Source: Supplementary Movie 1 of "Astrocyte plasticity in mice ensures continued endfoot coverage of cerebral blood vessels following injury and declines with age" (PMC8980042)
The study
The authors kill single astrocytes in the cortex of living, anaesthetised mice with a two-photon laser method (2Phatal), image through a cranial window, and ask what happens to neighbouring astrocytes, to vessel coverage and to the blood-brain barrier.

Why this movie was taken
It tests a cell the authors call a "replacement astrocyte", a neighbour of a previously ablated astrocyte at a precapillary arteriole. Mouse: Aldh1l1-cre x GCaMP5G; astrocytes express the calcium sensor GCaMP5G (gray, brighter when calcium rises); blood vessels are red. It is a single optical plane. A white dot appearing mid-movie marks the time and place of laser stimulation (800 ms, in the soma). White bars mark where the vessel response is followed. Graphs drawn at the top plot change in vessel diameter (left, %) and GCaMP ΔF/F (right, %) against time in seconds. The methods give one image every 3 s; the graph traces run to about 240 s, so the exact frame spacing is unsure. No scale bar.

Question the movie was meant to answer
Do calcium in the stimulated astrocyte and the diameter of the nearby vessel change around the laser stimulation, and if so how and when?

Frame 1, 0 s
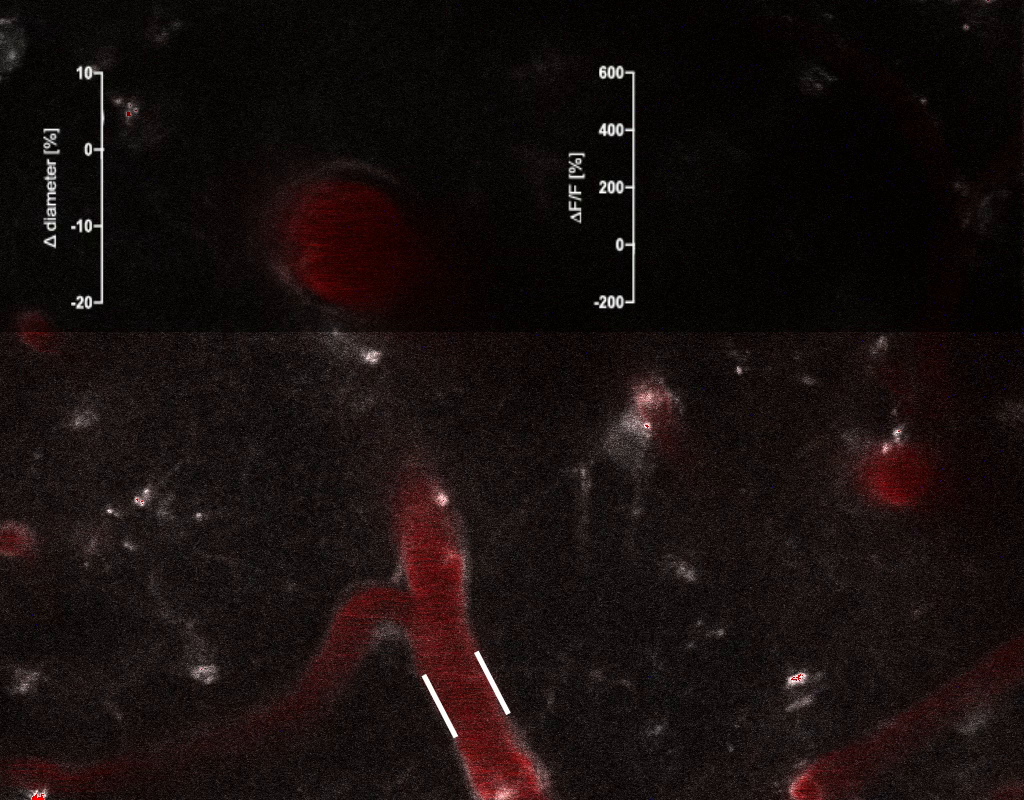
The movie films a gliovascular unit in living mouse cortex. Astrocytes extend processes to blood vessels and flatten into endfeet on the vessel wall, outside the contractile mural cells that set its diameter. Here the endfeet show as thin GCaMP5G-positive lines along the branching vessel, most clearly at the branch point. The white bars bracket the segment to be measured. In the close-up, a brighter cuff around a small vessel is probably an endfoot; the dim, hazy patch against it, from which two slender processes descend, is probably the astrocyte's soma. Whether this is the cell to be stimulated is not yet shown.

From other work, astrocytes can raise cytosolic calcium by releasing it from the endoplasmic reticulum, and endfoot calcium can lead to potassium or arachidonic acid metabolites reaching mural cells. The vessel may dilate or constrict, depending on which pathway dominates [PMC4023041]. The experiment asks whether a replacement astrocyte, having taken over territory from a killed neighbour, can still signal to the arteriole.

The system appears to be at rest: GCaMP5G is dim in the soma and endfeet, suggesting low calcium, and the vessel is open and filled. The scattered bright specks could be local calcium microdomains or autofluorescent granules; one frame cannot separate them. Both graphs are empty, so this is the starting point before stimulation.

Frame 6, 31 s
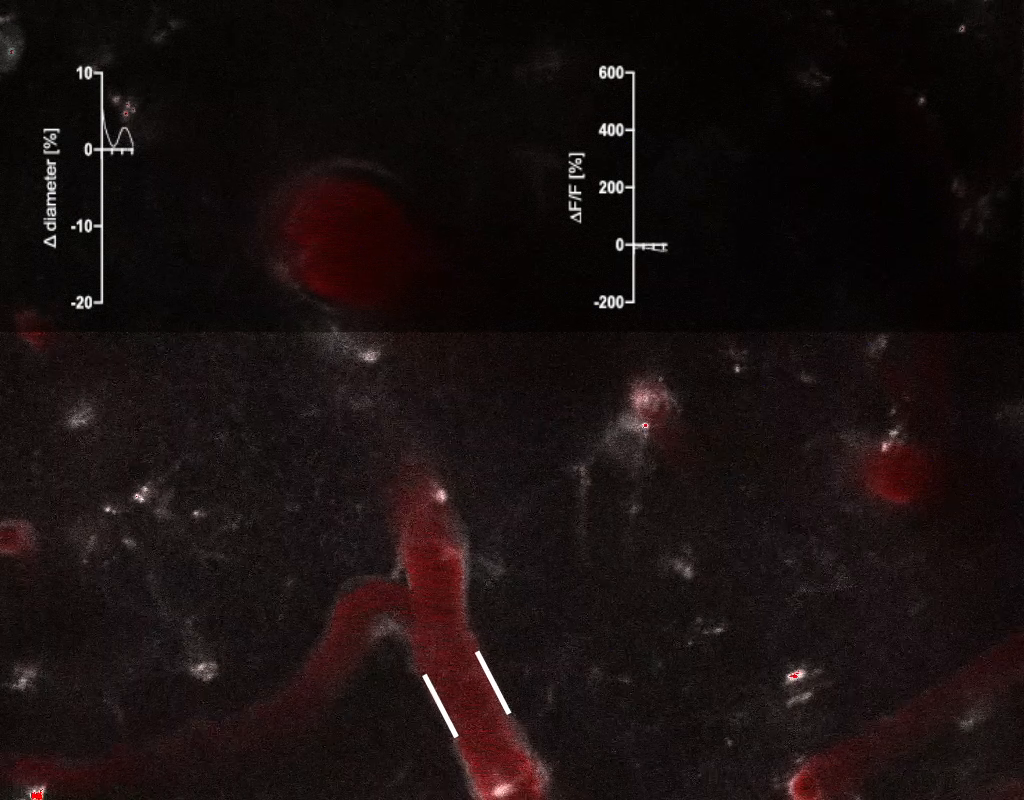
The gliovascular unit is still at rest: no stimulation dot has appeared, so this stretch is the baseline. The vessel's plotted diameter falls from about 5% above baseline to near zero, rises to about 3%, then falls again, while the GCaMP5G trace stays flat or drifts slightly below zero. The wall may therefore move by a few percent without a matching rise in the measured astrocyte calcium. This is probably spontaneous vasomotion, as mural cells slowly cycle their own calcium and tone. Two peaks are too few to prove a rhythm, and measurement noise or slight tissue movement could contribute. A response to stimulation must exceed these swings.

At 25 s a small territory of fine astrocyte processes beside the arteriole, near the branch point, switches on abruptly, and the endfoot lining next to it brightens with it. The lining dims again within about a frame while the wispy patch stays lit at 31 s. The sudden onset in one patch and its adjoining wall, with neighbouring specks unchanged, fits a spontaneous local calcium event better than a slow focus shift. The soma beside the small vessel shows no rise, so this event is not driven from there.

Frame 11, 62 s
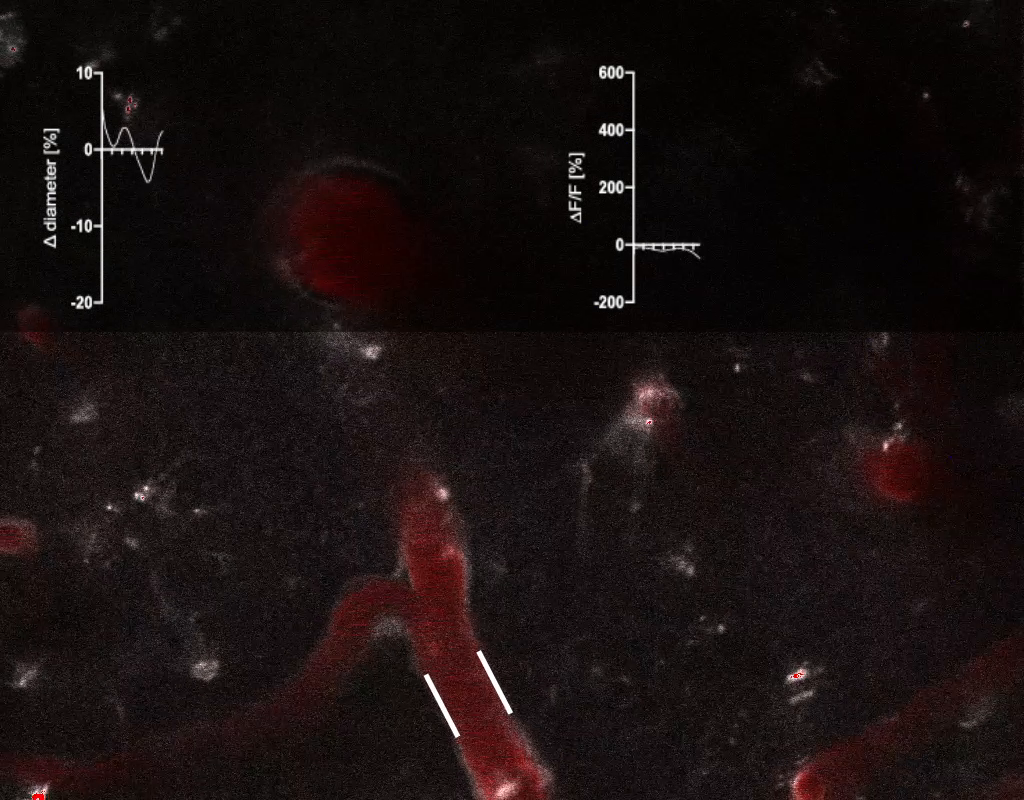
The gliovascular unit is still unstimulated, and the arteriole now goes through its deepest resting swing so far. Its plotted diameter narrows over roughly 15-20 s to about 4% below baseline, then re-widens faster to about 2% above it. Repeated peaks and troughs strengthen the case for vasomotion, probably mural cells cycling their own calcium and tone, and put the resting range at about +5 to -4%.

The traced astrocyte's GCaMP5G stays flat through the narrowing and most of the recovery. The wispy patch of processes beside the arteriole, however, lit up before this narrowing and decays only slowly, still at nearly half its peak at 62 s. A local astrocyte calcium event therefore does precede the swing, although an earlier trough came without one, so a causal link is only a guess. The gradual decay fits calcium falling back in those fine processes.

The GCaMP5G trace dips at the end to roughly 40-50% below zero. This could be a real fall in calcium, but with so dim a baseline a slight focus shift could produce it; the tissue also moves a little.

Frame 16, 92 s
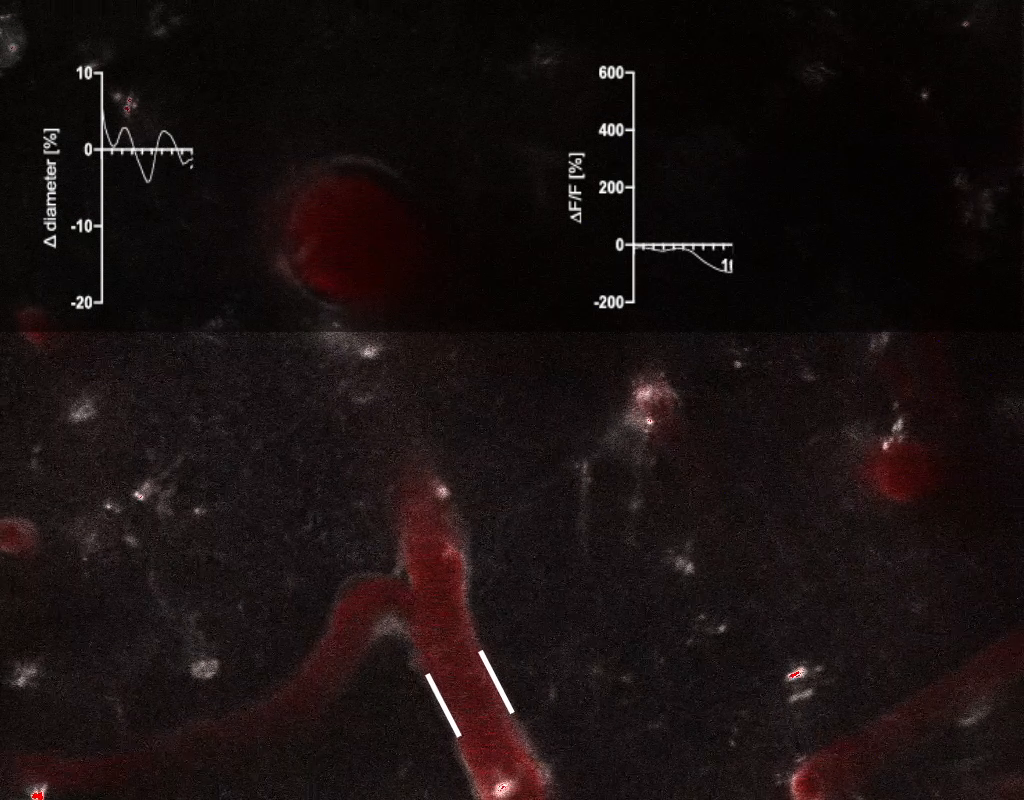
The gliovascular unit is still unstimulated, and the arteriole's tone keeps cycling within its resting range. The vessel peaks near +2.5%, narrows to about -2%, then begins to level off. Successive troughs are roughly 35 s apart, which supports slow vasomotion, probably from mural cells, though this is slower than the roughly 0.1 Hz reported in cortical arterioles [PMC10942987].

An astrocyte territory on the far side of the arteriole flares briefly at 86 s: two small spots roughly double in GCaMP5G and are back to rest by 92 s. This is a spontaneous, local calcium transient, and the arteriole stays within its resting range through it. The wispy patch beside the arteriole finishes fading.

The traced astrocyte's GCaMP5G keeps falling smoothly to nearly -100%, then flattens. Such a fall would leave almost no signal, yet the dim soma beside the small vessel loses only about a fifth of its signal and the presumed endfoot around that vessel hardly changes. The plotted depth is therefore mostly a baseline or smoothing effect on top of a modest dimming, which fits lower calcium, bleaching or a slight focus shift.

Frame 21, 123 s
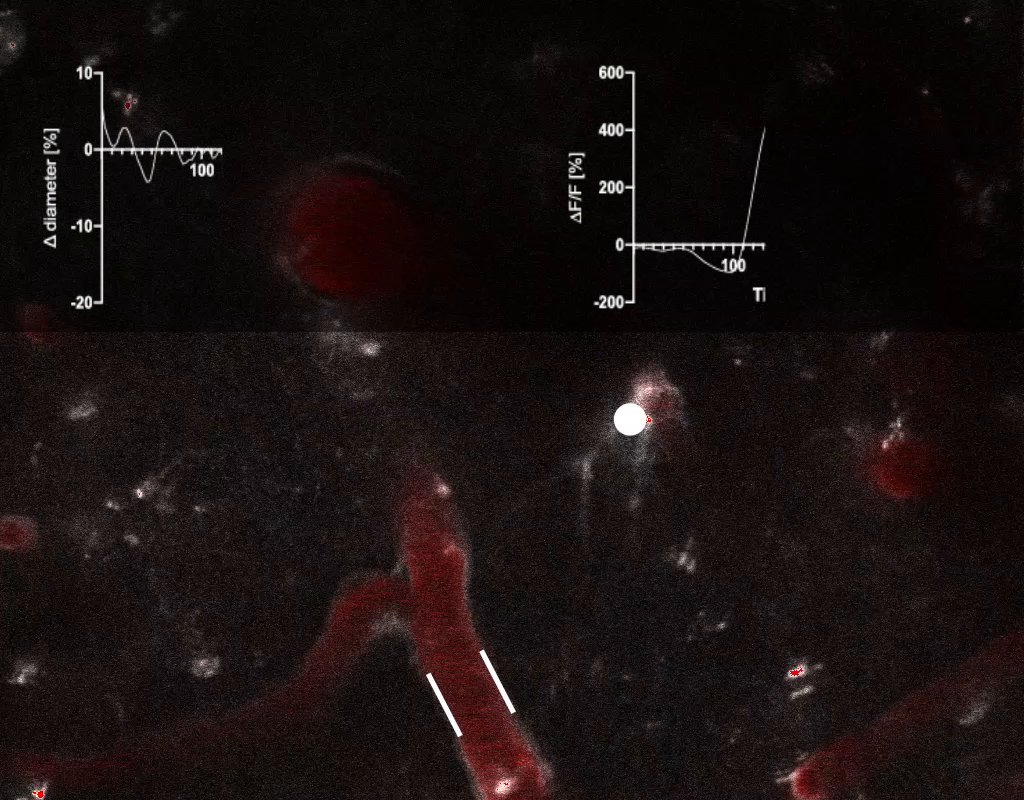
The target astrocyte is now stimulated: the dot marks the dim cell body where the two slender processes converge, beside the small vessel.

As the dot appears, GCaMP5G brightens modestly along the nearby processes and clearly in the presumed endfoot around the small vessel, suggesting that calcium is rising beyond the soma, probably through store release, though laser-induced membrane leak is also possible. The plotted signal, however, turns upward well before the dot, climbing from about -100% to +400%, while the cell shows no matching brightening until the dot. Smoothing through sparse points or poor alignment with the images probably explains this lead, because neither the soma nor its processes brighten in the preceding frames; the calcium plot also runs about 10 s ahead of the diameter plot.

The branch toward the arteriole and the endfoot lining on its wall are still at rest. The arteriole recovers from -2% to just below baseline and quietens, with no response yet beyond its resting swings.

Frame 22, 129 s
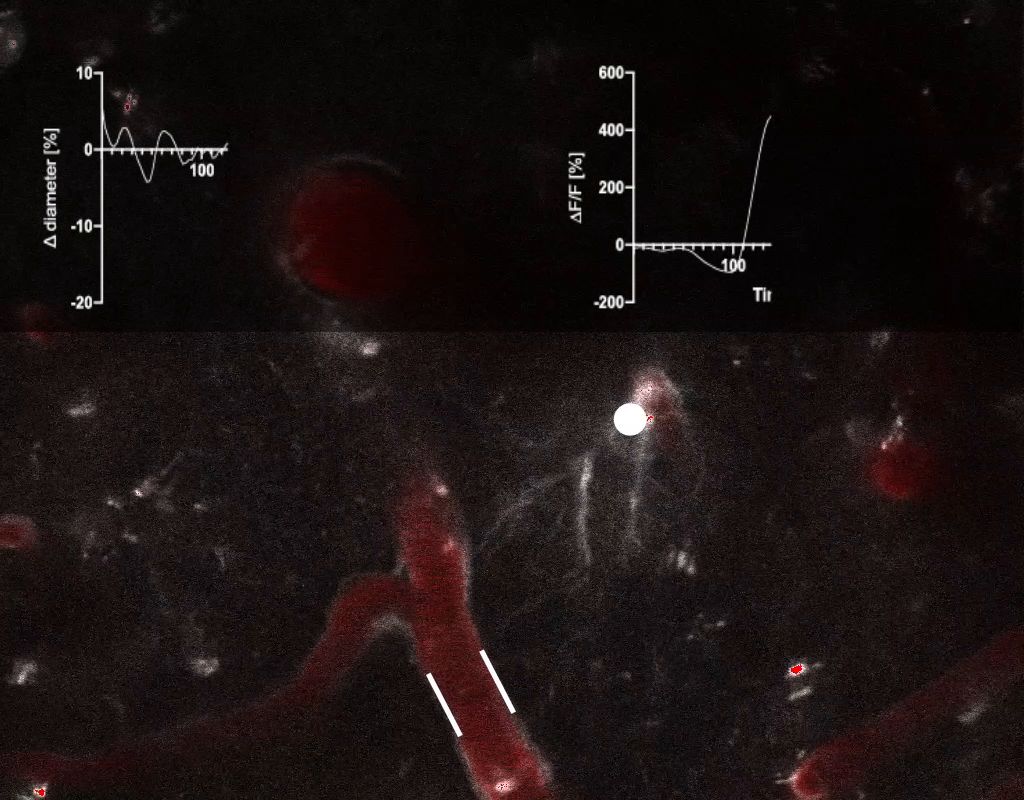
The stimulated astrocyte's calcium rise now spreads through its arbor. GCaMP5G brightens several-fold along both main processes, and finer branches that were barely visible appear, including some reaching toward the arteriole. The presumed endfoot around the small vessel also brightens. Unrelated specks nearby change little, so a focus shift is an unlikely cause; the branches are filling with signal rather than growing. Calcium release from the endoplasmic reticulum, probably through IP3 receptors and relayed along the processes, would fit this spread over seconds, but laser-induced calcium entry is not excluded. The dot hides the soma itself.

The plotted signal rises more slowly, from about 400% to 450%, as if nearing its peak, while the branches are still brightening.

One branch reaches the arteriole just outside the measured segment, on the branch-point side, and there the endfoot line on the wall brightens slightly, by about a quarter. The signal may therefore be arriving at the vessel before any change in tone. The endfoot patch at the branch point is still at rest. The diameter edges up to about +1%, well within its resting swings, so no vessel response can be claimed yet.

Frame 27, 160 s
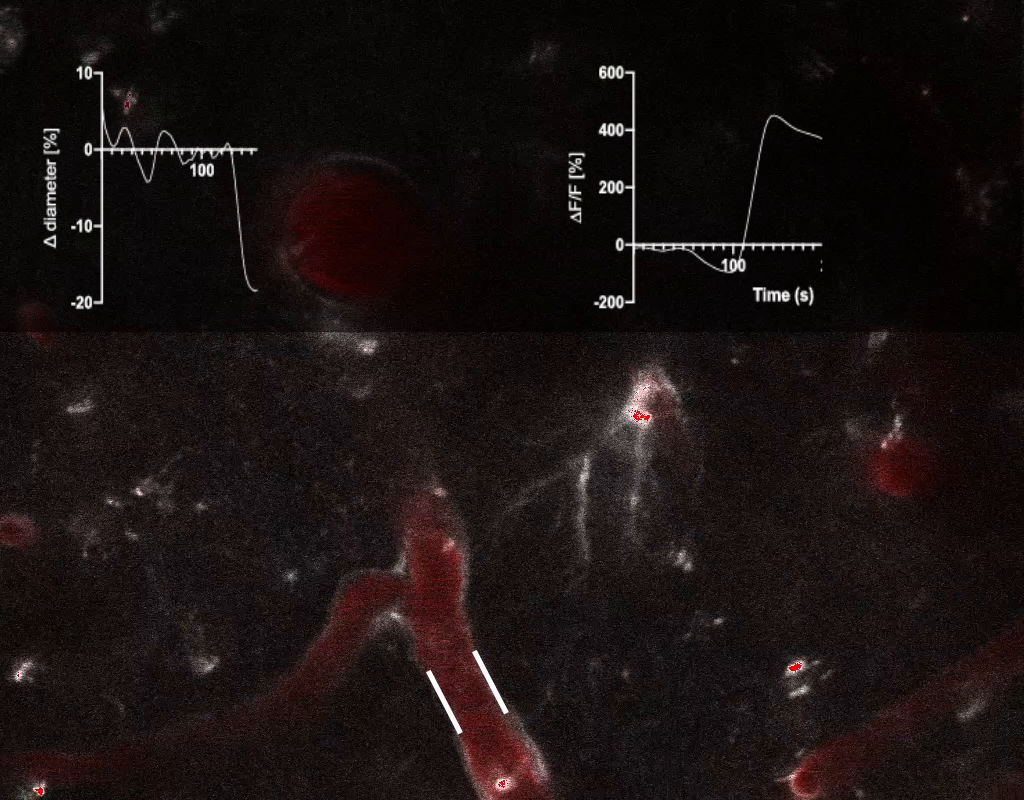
Endfoot calcium rises along the arteriole as the vessel constricts. GCaMP5G in the endfoot line brightens first where the stimulated astrocyte's branch reaches the wall, then at the branch point, and then on the far side of the measured segment, gaining roughly 45 to 85% above background. The wall of a separate vessel stays dim, so this is a local rise. The far-side lining brightens where the lumen barely changes, so squeezing of the tissue alone does not explain it. Calcium may be spreading between coupled endfeet, or a diffusible signal may be recruiting them.

The plotted diameter falls from about +1% to -18%, several times the deepest resting trough. In the lumen, narrowing is first detectable at 142 s and clear by 148 s, about 20 s after the dot appears. It is focal: the lumen right beside the measured segment narrows by about 8%, while farther stretches hardly change. Mural cells are probably contracting. Arachidonic acid converted to 20-HETE is one known route from astrocyte calcium [PMC4023041], and high potassium released by endfeet is another [PMC4354411]; mediators released by laser injury remain possible. Endfoot calcium away from the branch rises together with the narrowing, so it may partly follow it.

With the dot gone, the soma is saturated, from high calcium or laser-induced fluorescence. The finest branches are already fading while the soma and main processes stay bright. The plotted signal peaks near 450% and eases to 370%, but the calcium plot now runs over 30 s ahead of the diameter plot, so their drawing pace cannot give the delay.

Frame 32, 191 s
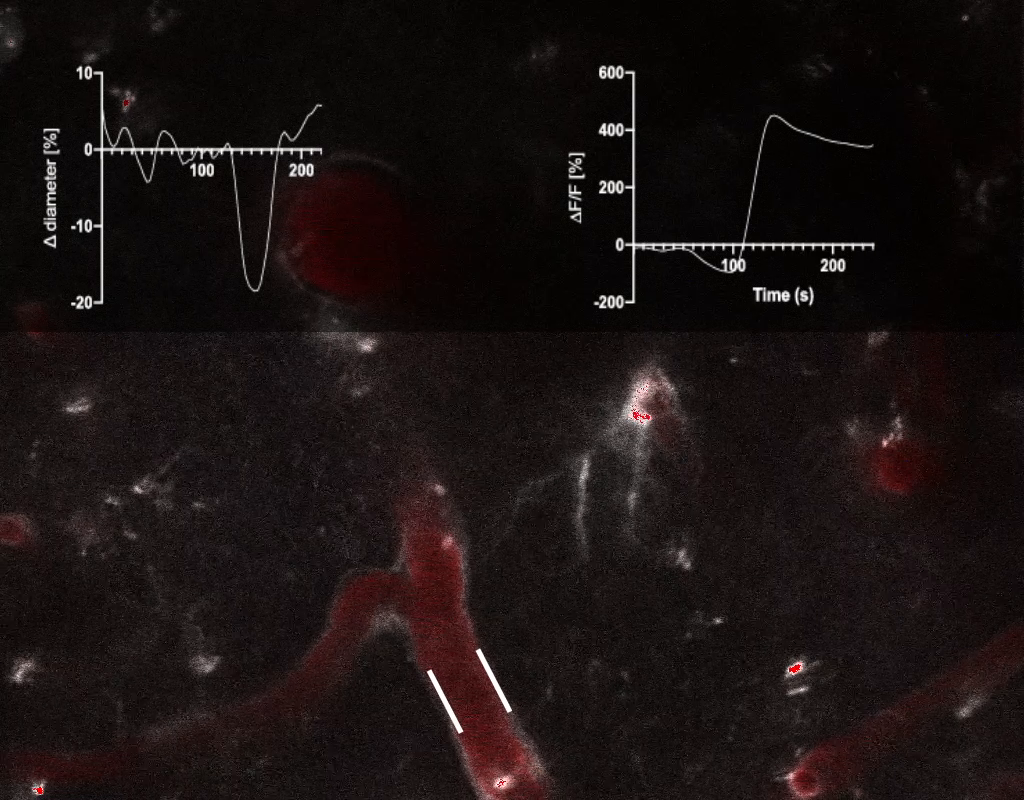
The arteriole relaxes as its endfoot calcium falls, although the stimulated soma stays bright. The lumen beside the measured segment is still about 10% narrow at 166 s and is back at its resting width by 185 s. Over the same frames the endfoot patches at the branch point return to rest, and the lining beyond the segment follows by 191 s. Vessel tone therefore tracks calcium in the arteriole's endfeet better than calcium in the soma. Falling endfoot calcium may end the constricting signal, or the endfeet may be responding to the vessel: in brain slices, arteriole constriction evokes astrocyte calcium events through TRPV4 channels [PMC7546852]. Mural cells are probably clearing their own calcium.

The diameter plot shows recovery from -18% to +2%, a pause, then a rise to nearly +6%. It is now drawn almost 30 s ahead of the images, so that late overshoot has not happened yet in the tissue shown. On its axis the constriction lasts about 50 s.

The astrocyte's plotted GCaMP5G only eases from about 370% to 340%, and its soma and main processes stay bright; prolonged calcium entry or laser damage could sustain that. A cell across the arteriole flares at 166 s and fades within seconds. Its neighbouring spots flared before stimulation too, so this is probably spontaneous, and it shows that the sensor itself can recover quickly.

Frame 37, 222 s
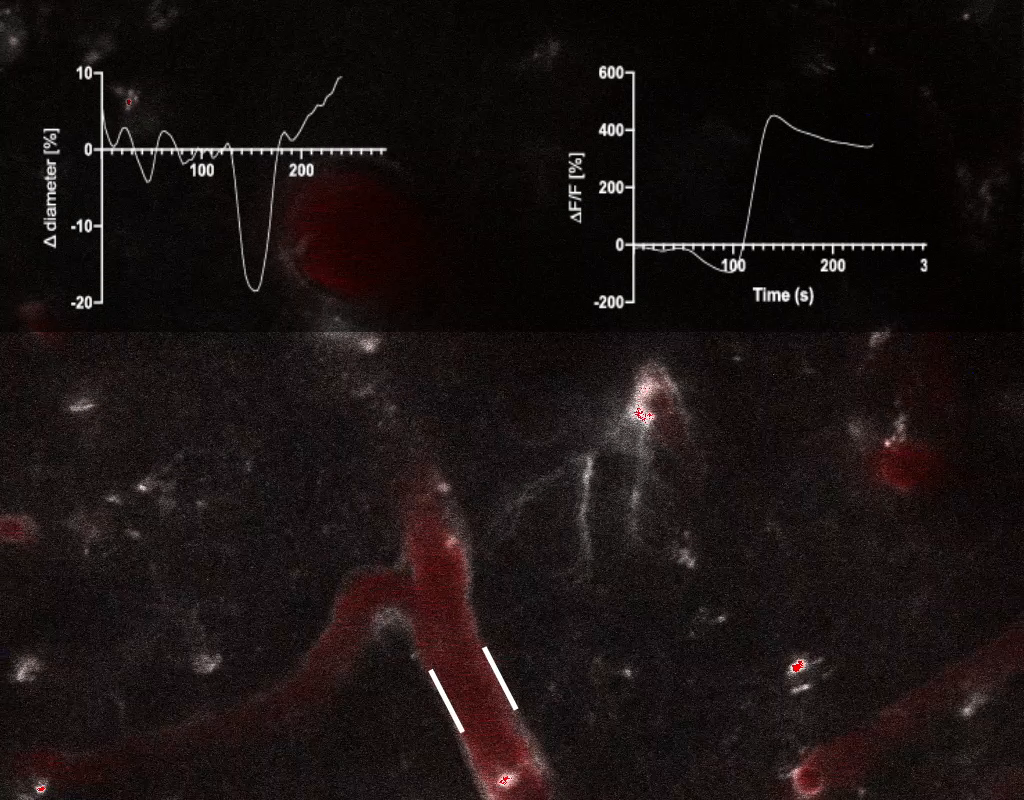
The arteriole stays relaxed, and the plot reports a dilation beyond its resting range. The plotted diameter climbs from about +6% to +9.5% by the end of the trace, near 240 s, roughly twice its highest baseline peak. It builds slowly on the graph's axis, over some 50 s, with no plateau recorded. In the images the lumen beside the measured segment is at or only slightly above its resting width, while the tissue slides steadily, so the size of this second phase rests on the plot and slow drift is not excluded. If real and uniform, it would cut flow resistance by about 30%. Mural cells would then be relaxing below their starting tone, perhaps as a rebound after reduced flow or through astrocyte-derived dilators.

The endfoot lining around the arteriole stays close to its resting GCaMP5G level, so a sustained rise there is not seen to accompany the dilation. The stimulated astrocyte stays bright in its soma and main processes, and its thin branch toward the arteriole remains visible; its plotted GCaMP5G had already ended near 340%. Sustained soma calcium thus spans constriction, recovery and the later phase, so it does not by itself set vessel tone. The sequence fits preserved astrocyte-to-vessel signalling, but one stimulation without an off-target control cannot exclude direct laser effects.

